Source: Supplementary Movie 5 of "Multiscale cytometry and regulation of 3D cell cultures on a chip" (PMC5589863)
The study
The authors build a microfluidic chip in which about 500 droplets of cells in liquid agarose are held in small hexagonal wells ("anchors"). The cells in each droplet gather into a spheroid, the agarose is gelled in the cold, and the oil around the droplets is replaced by culture medium. Most experiments use H4-II-EC3 rat hepatoma cells; the cell type is not restated for this movie.

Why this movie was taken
It is a test of a method for handling single spheroids. After the change from oil to medium, a focused infrared laser (1480 nm, 50 mW in the methods) is aimed at the agarose bead in one anchor to heat it locally, while medium flows through the chamber (100 µL per min in the methods). Single transmitted-light view, no fluorescent marker; the hexagon is an anchor, and the laser can appear as a bright spot. The printed clock runs from 00:00 to 00:04, probably min:sec as in the other movies. No scale bar.

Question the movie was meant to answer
What happens to a gel-held spheroid when its agarose is heated locally under flow?

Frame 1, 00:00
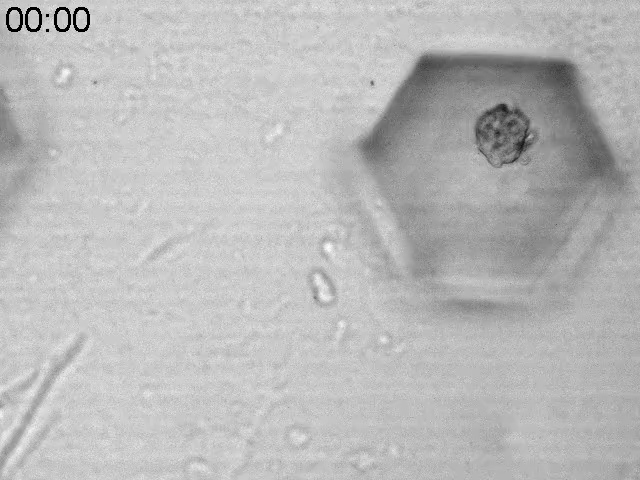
A single spheroid, probably of H4-II-EC3 rat hepatoma cells, sits in its anchor as one cohesive body before any visible effect of heating. The cells are packed so tightly that most individual borders are lost inside a dark, scalloped outline, while a few rounded cells or blebs remain loosely attached along one flank. In hepatoma spheroids generally, cadherin junctions join the cells and actomyosin tension compacts them; agarose offers no adhesion sites, so cells bind each other instead of the matrix.

The gel itself is nearly invisible because it is mostly water, but it probably explains how the spheroid can rest off-centre, clear of the anchor walls, while medium flows past. Its pores let nutrients and oxygen diffuse in while shielding the cells from drag. The physical network of agarose helices sets on cooling and melts only well above its setting temperature, so it stays solid at culture temperature.

The experiment tests that hold. Water absorbs 1480 nm light strongly, so the laser should melt the gel locally and expose the spheroid to flow. Two things are at stake: whether the spheroid is freed, and whether its cell–cell contacts keep it whole. No laser spot lies on the anchor yet; a faint bright-and-dark disturbance in the open chamber beyond it may be the laser waiting off target. Transmitted light cannot report viability.

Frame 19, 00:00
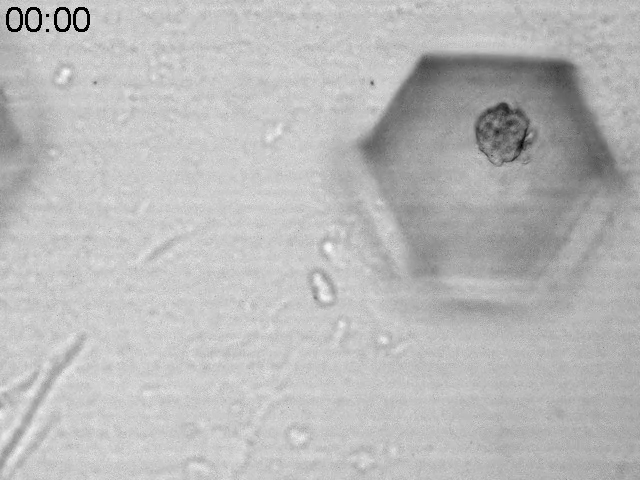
The spheroid is still held in its anchor, with no displacement, rotation or loosening beyond the flicker between frames. Its scalloped outline and the small rounded cells or blebs on its flank keep the same arrangement. Those attachments matter because they are weakly joined and should be among the first parts to sway or shear off if flow reached them. Their stillness fits a gel that is still solid around the whole cluster, although slow flow inside the well could look the same.

The printed clock has not advanced by a second, too short for cells to crawl, change their junctions or compact further. This stillness therefore reports mechanical confinement, not cell health or activity.

A faint bright disturbance, probably the laser, first lies in the open chamber, then briefly lights the anchor's far walls and is lost again. It never comes near the cells, so this interval serves as a short unheated comparison: in the gel around the spheroid, nothing yet gives way.

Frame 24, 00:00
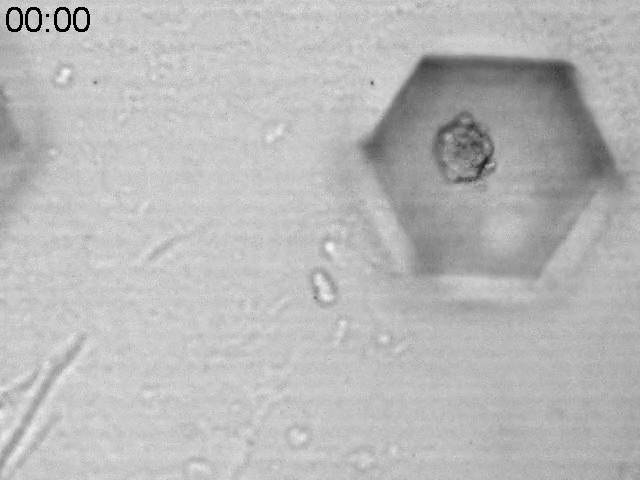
The spheroid has come loose from its fixed position and is being carried through the anchor, so its gel support has given way or the bead holding it is moving. The order of events points to the heating: a bright patch, probably the steered laser, enters at the anchor's wall, reaches the spheroid's flank while the cells are still motionless, and lies on their other side one frame later. Only then do the cells move, drifting and then speeding up to cover roughly three-quarters of their own diameter before the clock reaches one second. That is far too fast for cell crawling, so the motion must be passive.

Melted agarose would let flow drag the spheroid, but the whole bead sliding would look similar, and melting itself is not visible. The anchor's lower walls also look sharper while the patch is inside, so this is probably an optical effect of the light or heat rather than a change of shape.

The cells travel as one body, with the small flank attachments still in place, so cell–cell contacts withstand this first motion. The softer outline and brighter interior fit a tilt or change of height better than rapid cell rearrangement.

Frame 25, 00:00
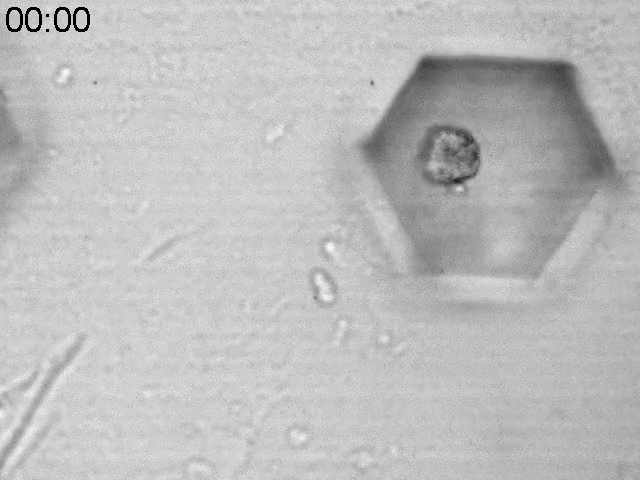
The spheroid is now tumbling as it drifts, which suggests that fluid surrounds it and exerts a torque. Its centre shifts by only about a fifth of its diameter, but the flank attachments swing to its underside, a turn of roughly an eighth of a revolution or more. The cell bulging from its top drops out of view and the outline looks rounder, so it probably also rolls out of the image plane rather than compacting, since cells could not remodel their junctions in under a second.

Turning this much with so little travel favours a spheroid spinning in locally melted agarose over a solid bead sliding with it, although a rolling bead is not excluded. Uneven flow in the well, perhaps with convection from the heated spot, could supply the torque. The bright patch persists, but the gel boundary remains invisible.

The cluster stays whole and at least one small attachment remains, so cell–cell contacts withstand the tumbling. The spheroid is mobile but has not left its anchor.

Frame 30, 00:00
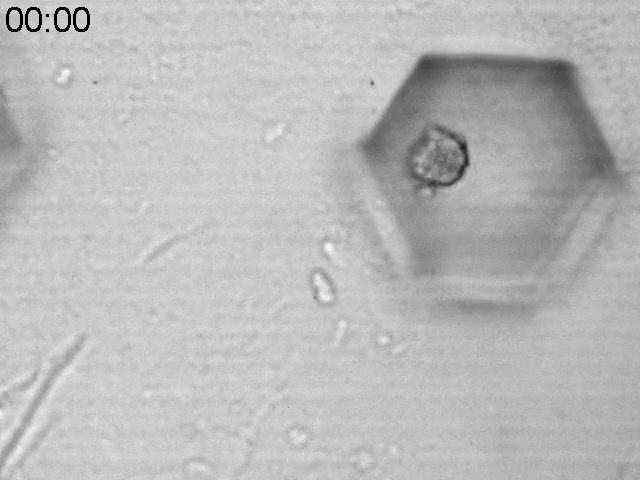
The spheroid keeps tumbling, then almost comes to rest, so whatever was pushing and turning it has weakened or something now blocks it. It drifts only about a fifth of its diameter toward the nearest corner of the anchor, while the small attachment beneath it swings around by roughly 30 degrees. Most of this happens early, and then travel and rotation fade together.

The bright patch moves away from the cells over the same interval, crosses to the far lower wall and leaves the anchor. That steady path fits a steered laser, and the far wall blurs and gains a dark band as it leaves, probably through the changed light or heat there. The slowing therefore coincides with withdrawal of the heating. Weaker convection, a sheltered corner, or gel that was never melted could each explain it. Re-setting is less likely, because agarose-type gels set far below their melting point; one agar sets at 35 °C and melts at 82 °C (PMC8703883).

A flatter, more angular profile comes into view, probably another face of the same cluster. The attachment stays joined, so cell–cell contacts still hold, and the spheroid remains inside its anchor.

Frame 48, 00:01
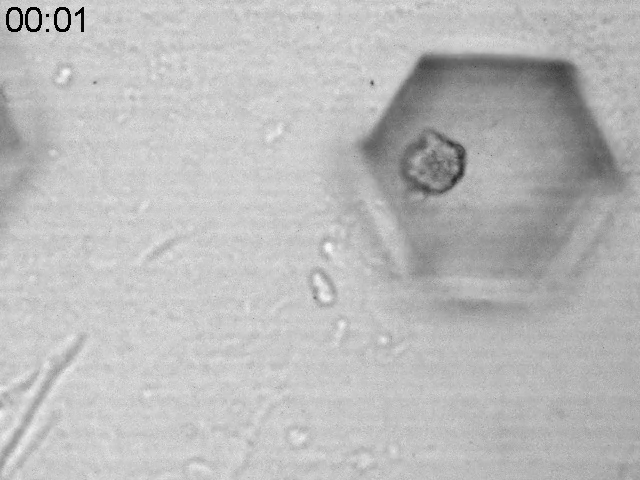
The spheroid is still mobile but only creeping, so whatever drives it is weak. Its centre shifts by only about an eighth of its diameter, toward the adjacent side wall, while its profile changes slowly: a cell bulge emerges at the top and the small attachment beneath becomes fainter. That pairing fits a slow roll, probably in softened or melted agarose, although a slowly rolling bead would look similar.

The attachment has probably turned under the cluster or out of focus. No freed cell is seen drifting away, and the main body stays whole, so its cell–cell contacts still hold.

The bright patch, probably the steered laser, returns midway but only along the far wall, more than two diameters from the cells, and then leaves again. That explains why the wall brightens and then regains its double-banded look; no gel need have washed out. The spheroid's creep does not change as the patch comes and goes, so heating at that distance has no visible effect on it. The spheroid has loosened, but has not been released from its anchor.

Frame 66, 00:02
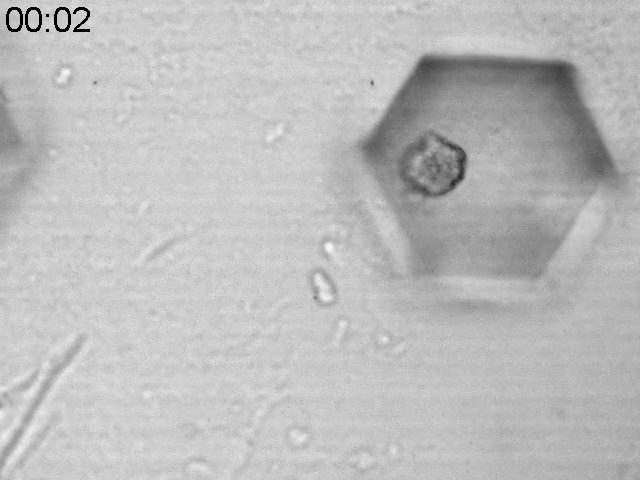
The spheroid has almost stopped, so the drive that rolled it has faded or something now holds it. Its centre shifts by only a few percent of its diameter, and the same angular face and top bulge stay in view. Unmelted agarose on that side of the anchor could be bracing it, or it could be resting in slow fluid.

For most of this interval the heating is off target: the bright disturbance that probably marks the laser stays at or beyond the anchor's far walls. Late on, it enters across the far lower wall, which turns from doubled and blurred to a sharper, bright band, and a bright patch then moves a little way into the well. The spheroid hardly responds, so heating at that distance has not yet loosened whatever holds it or driven strong flow past it.

A faint rounded attachment persists beneath the cluster for most of the interval, making its earlier loss unlikely. The cells remain one body, though with so little motion this hardly tests their contacts.

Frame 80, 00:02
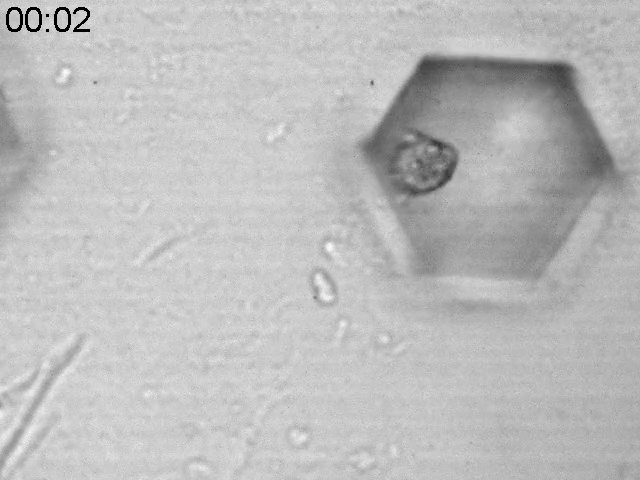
The spheroid was probably braced by agarose that is still solid. It starts to yield only at the end of this interval, as heating is worked through the rest of the anchor. A distinct bright spot on the far side sweeps back and forth, coming gradually closer to the cells. That path fits a laser being steered through the gel to clear it in passes, rather than gel moving by itself.

The cells barely respond while the spot is far off. Late on, when it comes within about two spheroid diameters, the spheroid shifts by roughly a sixth of its diameter, away from the spot and toward the nearest corner, and its pointed top gives way to a blunter face with a ragged fringe on the corner side. This suggests a roll as gel loosens, driven by flow or heat-driven convection, although a shifting bead remains possible.

The fringe is probably loosely attached cells turned into view. No cell visibly separates, so cell–cell contacts hold, and the spheroid stays inside the anchor.

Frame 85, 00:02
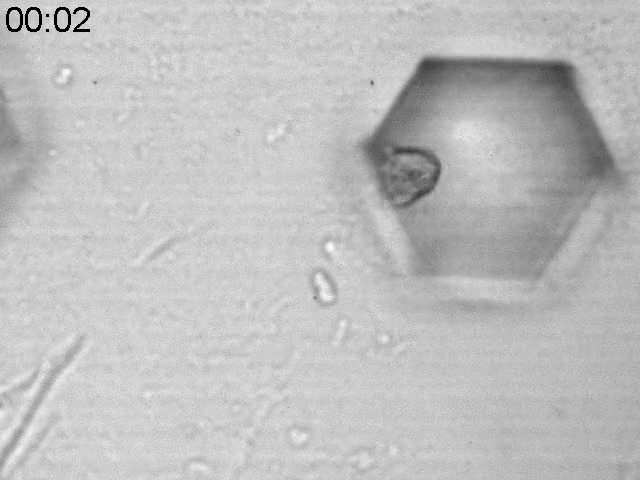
The spheroid has now given way and is being carried, rolling, into the anchor's nearest corner, so the agarose thought to be bracing it is probably melting or being displaced. It travels roughly a third of its diameter at a fairly steady pace, while the bright patch advances toward it and the cells keep retreating from that side. This pairing strengthens the link between local heating and release, although the patch is broad and may be warmed, refracting gel rather than the laser itself.

The face turned toward the patch becomes a smooth, continuous arc, and inner features appear and fade within a few frames. This fits a roll through the focal plane, far too fast for cells to remodel their junctions. Flow or heat-driven convection could push it, but a sliding bead remains possible.

The ragged fringe now reaches the wall, where its cells are hard to follow. The main body stays whole, so its cell–cell contacts hold, and the spheroid has not visibly left the anchor.

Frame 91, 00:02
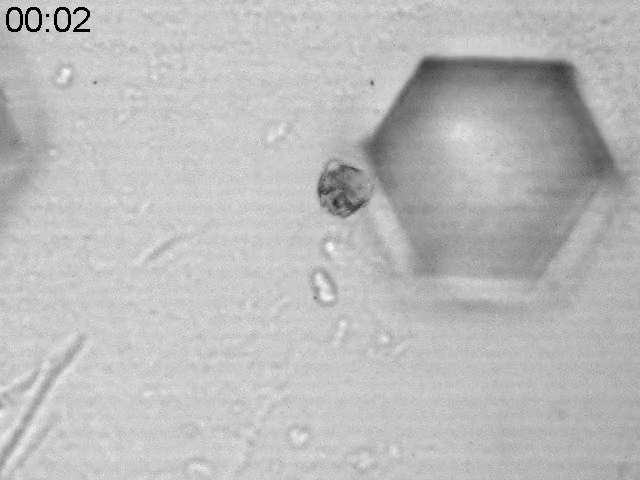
The spheroid has now been released from its anchor: it passes the corner and emerges whole into the main chamber, where flow is much faster. It travels a little over one diameter, with its largest step early and a steadier creep afterward. This favours release from melted agarose over the sliding of an intact bead, although gel fragments could still cling to it invisibly.

A small rounded body, about a quarter of the spheroid's diameter, appears just outside the ragged fringe and moves roughly two spheroid diameters in one frame before disappearing. It is probably a loosely attached cell shed from the fringe, though it could have come from upstream. Its speed reports the chamber flow; the spheroid lags far behind it, probably slowed by the rim, residual gel or sheltered fluid.

Many cell borders sharpen as the spheroid clears the wall, so this is a change of optics and height, not remodelling. A translucent cell or bleb stays attached at its upper edge, so most cell–cell contacts withstand the exit.

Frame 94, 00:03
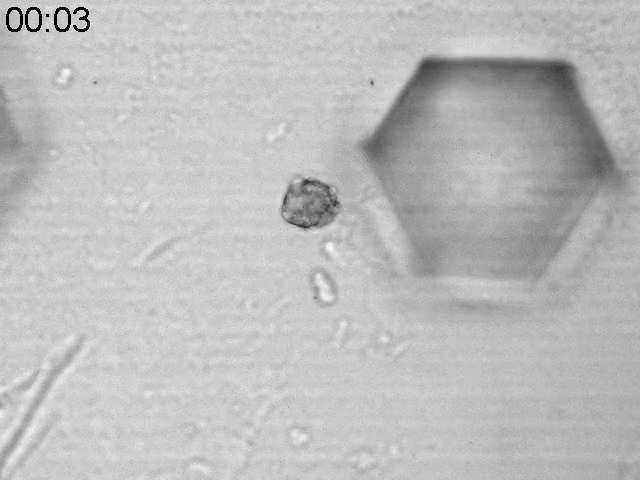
The spheroid is now completely clear of its anchor and keeps moving away from it across the chamber, covering about two-thirds of its diameter at a fairly steady pace. The bright patch in the anchor weakens and shifts back toward the upper wall partway through, away from the exit path, yet the cells do not slow markedly. Chamber flow is therefore probably driving them now, rather than heat-driven convection or laser light.

The spheroid still moves far more slowly than the small body that shot past earlier. Now that it is beyond the rim, contact with the chamber floor, slow fluid near it or clinging agarose are likelier brakes. A faint wavy strand appears between the spheroid and the wall at the end, where nothing was visible before. It could be a gel remnant or cell material left at the exit, though refraction by warm fluid is possible.

The pale wall-side region gives way to a more evenly textured interior with a crisp rim, as expected from rolling and leaving the wall's optical shadow. Small translucent cells or blebs remain on its edge and no further cell separates, so cell–cell contacts hold in open flow.

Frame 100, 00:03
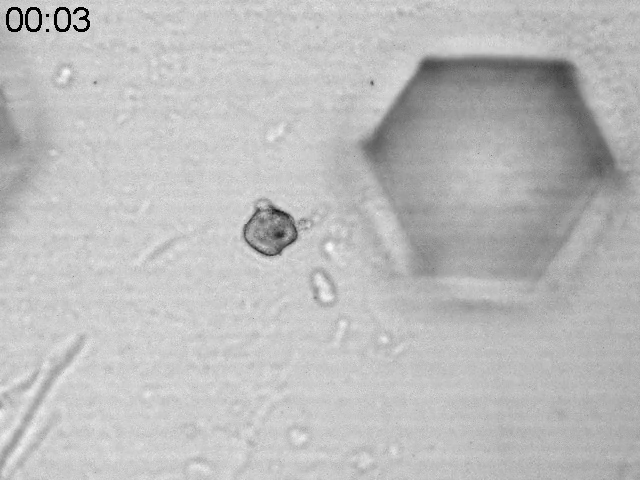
The flow keeps carrying the spheroid from its anchor, but something still seems to hold it back. It covers a little under one diameter, slowing early and then speeding up to its fastest step at the end. The bright patch in the anchor goes out just as the cells speed up, so heating is not driving them; a restraint that stretched and yielded, or a rise into faster fluid, could explain the surge.

A small clump of rounded cells or blebs emerges from the side facing the anchor. A gap opens between it and the spheroid, yet it follows. At the end the clump seems to divide: its nearer part keeps up with the spheroid while a fainter part lags behind. A free body should be swept ahead by the flow, so the nearer part is probably tethered by thin cell remnants or sticky gel, and may add drag. The wavy strand stays by the wall with no visible link to the clump, weakening the idea that it was being drawn out.

The smooth rim and dark inner spot probably reflect a change of focus or height. Peripheral contacts are loosening, but the translucent upper bleb and the main body hold.

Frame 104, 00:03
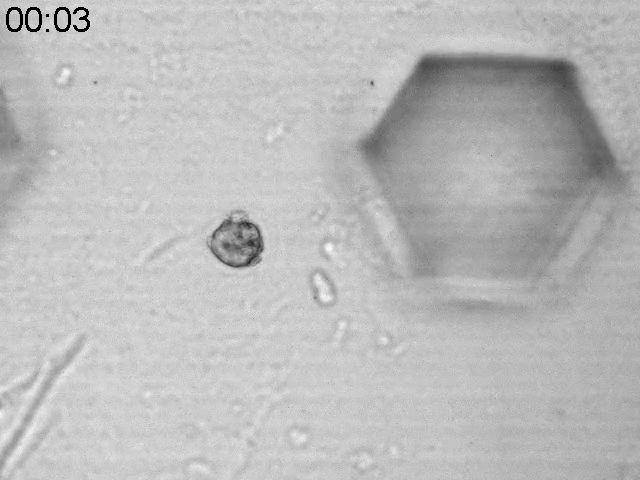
The flow carries the freed spheroid farther into the chamber as it rolls, without the sudden lurch expected if a stretched restraint had just snapped. It covers about two-thirds of its diameter, with the largest step first and a steady pace afterward, so drag in open flow now explains the motion well enough. The anchor shows no bright patch throughout, which again points to flow rather than heating.

The rounded clump that trailed behind closes its gap and swings roughly 50 degrees around the spheroid's rim, ending pressed against it. A free body could catch up by chance, but this shared turning supports the suspected tether. The translucent upper bleb turns much less, so the clump is probably being wrapped in by an out-of-plane roll and local flow. The clump's fainter part does not follow: it stays in place behind them, where nothing lay before the spheroid passed, so it is probably shed cell material or a bleb stuck or slowed near a chamber surface.

Another bleb or cell appears on the leading face and darker patches emerge inside, probably through rolling and focus. The main body stays whole, so its cell–cell contacts hold.

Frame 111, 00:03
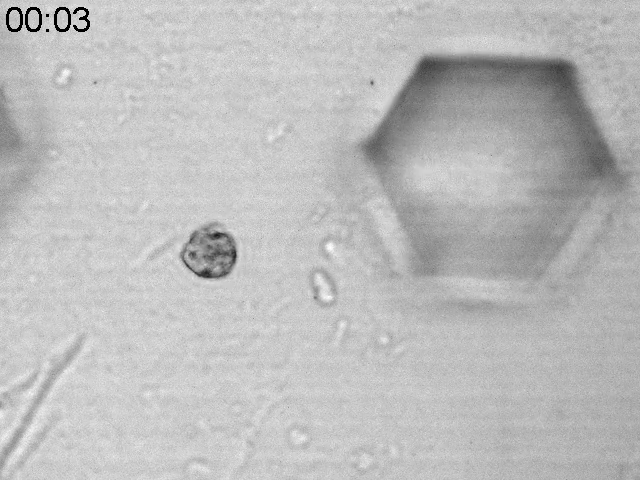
The spheroid keeps rolling through the open chamber as flow carries it about half a diameter farther from its anchor. Its pace is uneven: it slows almost to a halt midway and then picks up to its fastest step at the end. Dark spots on its visible face move forward relative to the body, from near the middle almost to the leading rim, while the translucent upper bleb sinks to a faint cap. This fits a cluster turning in the direction of travel, as shear near a chamber wall would make it do, although changing focus also contributes. Intermittent contact with that wall could explain the near-stall.

The trailing clump is now drawn onto the spheroid's underside, where it merges into a dark margin, probably wrapped in by the roll rather than rejoined by new junctions, which could not form this fast.

A bright patch returns in the empty anchor near the exit corner, probably renewed heating. The spheroid had already begun to speed up before it came back, so chamber flow remains the likelier driver. No cell visibly separates, and cell–cell contacts hold.

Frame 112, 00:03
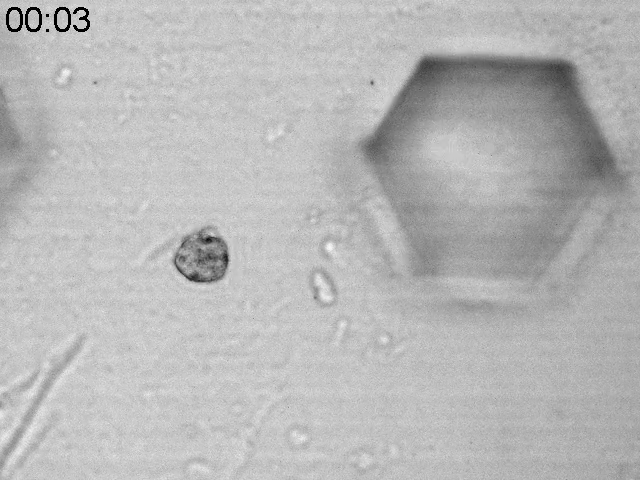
Chamber flow keeps carrying the spheroid away from its anchor in the same direction, but it advances only about a sixth of its diameter over this brief step. With the clock still at 00:03, that is too little to show whether it is slowing.

The spheroid's outline turns from nearly round to more angular, the dark margin on its underside thins, and a dark spot now lies beneath the translucent upper bleb. Continued rolling, with some change of focus, explains this better than cells rearranging. The wrapped-in clump can no longer be told apart from the main body, but no cell visibly separates, so cell–cell contacts hold.

Between spheroid and anchor, the faint fragment left behind earlier, still until now, shifts the same way by about half the spheroid's step. It is probably shed cell material working loose in slow fluid near a chamber surface, while brighter bodies beside it stay fixed. In the empty anchor the diffuse bright patch moves away from the spheroid's side without visibly altering its course, again favouring flow over heating as the driver.

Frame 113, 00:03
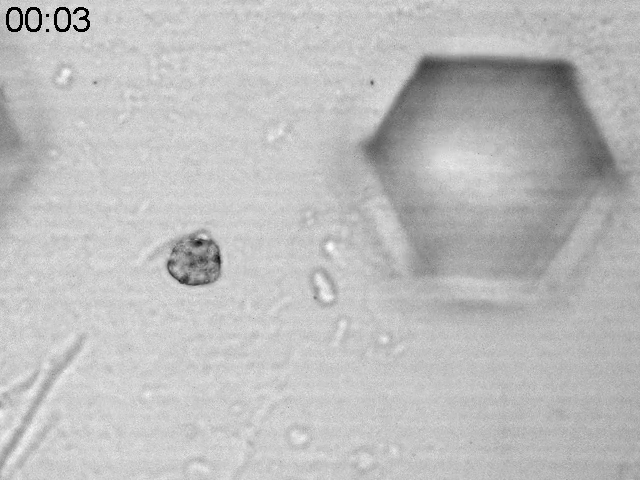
The spheroid continues to be carried away from its anchor in the same direction, moving about a seventh of its diameter. That roughly matches the last step, so if the frames are evenly spaced, drag from chamber flow is driving it steadily. The bright patch in the empty anchor strengthens without changing this pace, which again argues against heating as the driver.

The cells turn little this time. The dark spot under the translucent upper bleb stays beneath it, while an inner feature shifts slightly toward the leading rim and the trailing side looks flatter, fitting a slow roll or slight change of focus.

The spheroid is now passing a faint line that looks joined to its bleb, but that line has lain in the same place since before the cells left their anchor, so it is a fixed mark on the chamber and not material clinging to the cluster. The faint fragment behind does drift the same way while its neighbours stay fixed, supporting slow flow near a surface. No cell visibly separates, so cell–cell contacts hold.

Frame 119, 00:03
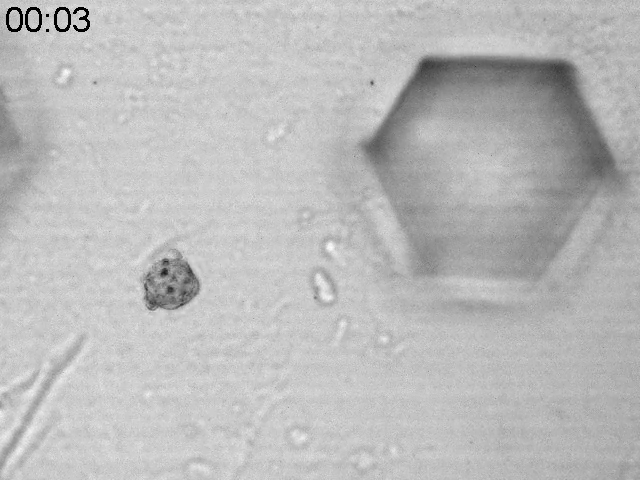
Chamber flow keeps carrying the spheroid away from its anchor, but less steadily than the last two steps suggested. It covers a little over half its diameter, moving quickly at first, nearly stalling midway and then picking up again. The bright patch in the anchor jumps to the exit-side corner at the start and then stays there, slowly weakening, while the cells slow and speed up. Their uneven pace therefore does not follow the heating, and intermittent contact with the chamber floor, or clinging gel, is likelier to explain it.

The translucent upper bleb comes back out as a distinct cap, the dark spot beneath it moves inward from the rim, and a rounded bulge emerges low on the leading side. This fits a further roll with a change of focus. The bulge may be the wrapped-in clump coming back into view, or another loose cell.

No cell visibly separates, so cell–cell contacts hold in the main body even as small bodies on its surface are turned outward into the flow.

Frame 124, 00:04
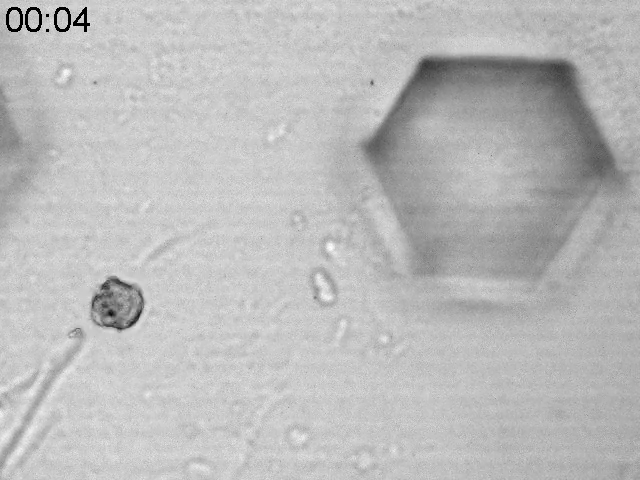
The flow carries the spheroid about one diameter farther from its anchor, and one of its loosely attached cells, or a small clump, now visibly separates. The rounded bulge low on the leading side first protrudes, then stretches away, and ends ahead of the spheroid across a clear gap. In the last step it outruns the spheroid, as a small, freed body carried by the flow should, although a thread too fine to see could remain. Shear and rolling probably peeled it off where its contacts were weakest, so earlier notes that contacts hold apply to the main body, not all of its periphery.

The spheroid itself stays compact. Its translucent upper bleb shrinks from view while inner dark spots rearrange, fitting further rolling. Its pace remains uneven, with its longest step at the end as the gap widens, so intermittent contact with the chamber floor is still plausible.

Local heating under flow has thus probably freed a largely intact spheroid, though its viability remains unknown.

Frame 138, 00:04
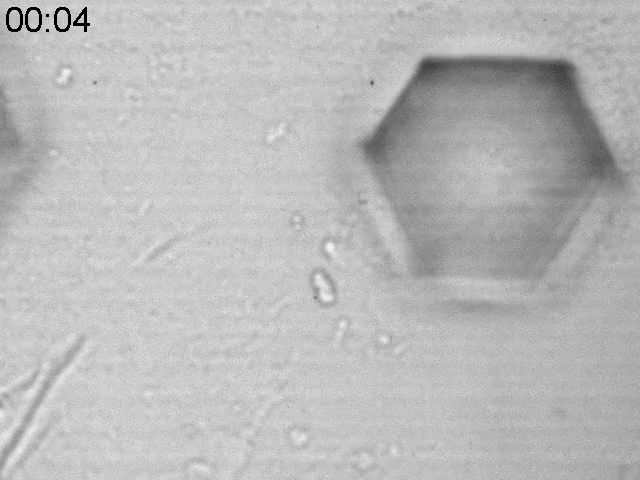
The flow sweeps the spheroid out of view, leaving its anchor empty, so local heating under flow has most likely released it and let the medium carry it off. The cells are first seen once more, still one rounded body, after their longest step yet in the open chamber, a little over half a diameter, with the freed cell or small clump still ahead of them. One frame later both are gone and do not return. To leave by the nearest side the spheroid had to travel more than two of its own diameters in that step, about the pace of the small body that shot past at the exit. It probably lost contact with the chamber floor and rose into faster flow, although a cut in the recording is possible.

The bright patch lingers in the empty anchor and goes out only after the cells have left. Beside the anchor wall, where the wavy strand lay, a compact rounded body becomes clearer and creeps slightly outward; it is probably cell material or gel left at the exit. The main body shows no sign of breaking up before it leaves, but its later state is unknown. Melted or residual agarose cannot be seen, and neither can cell viability.

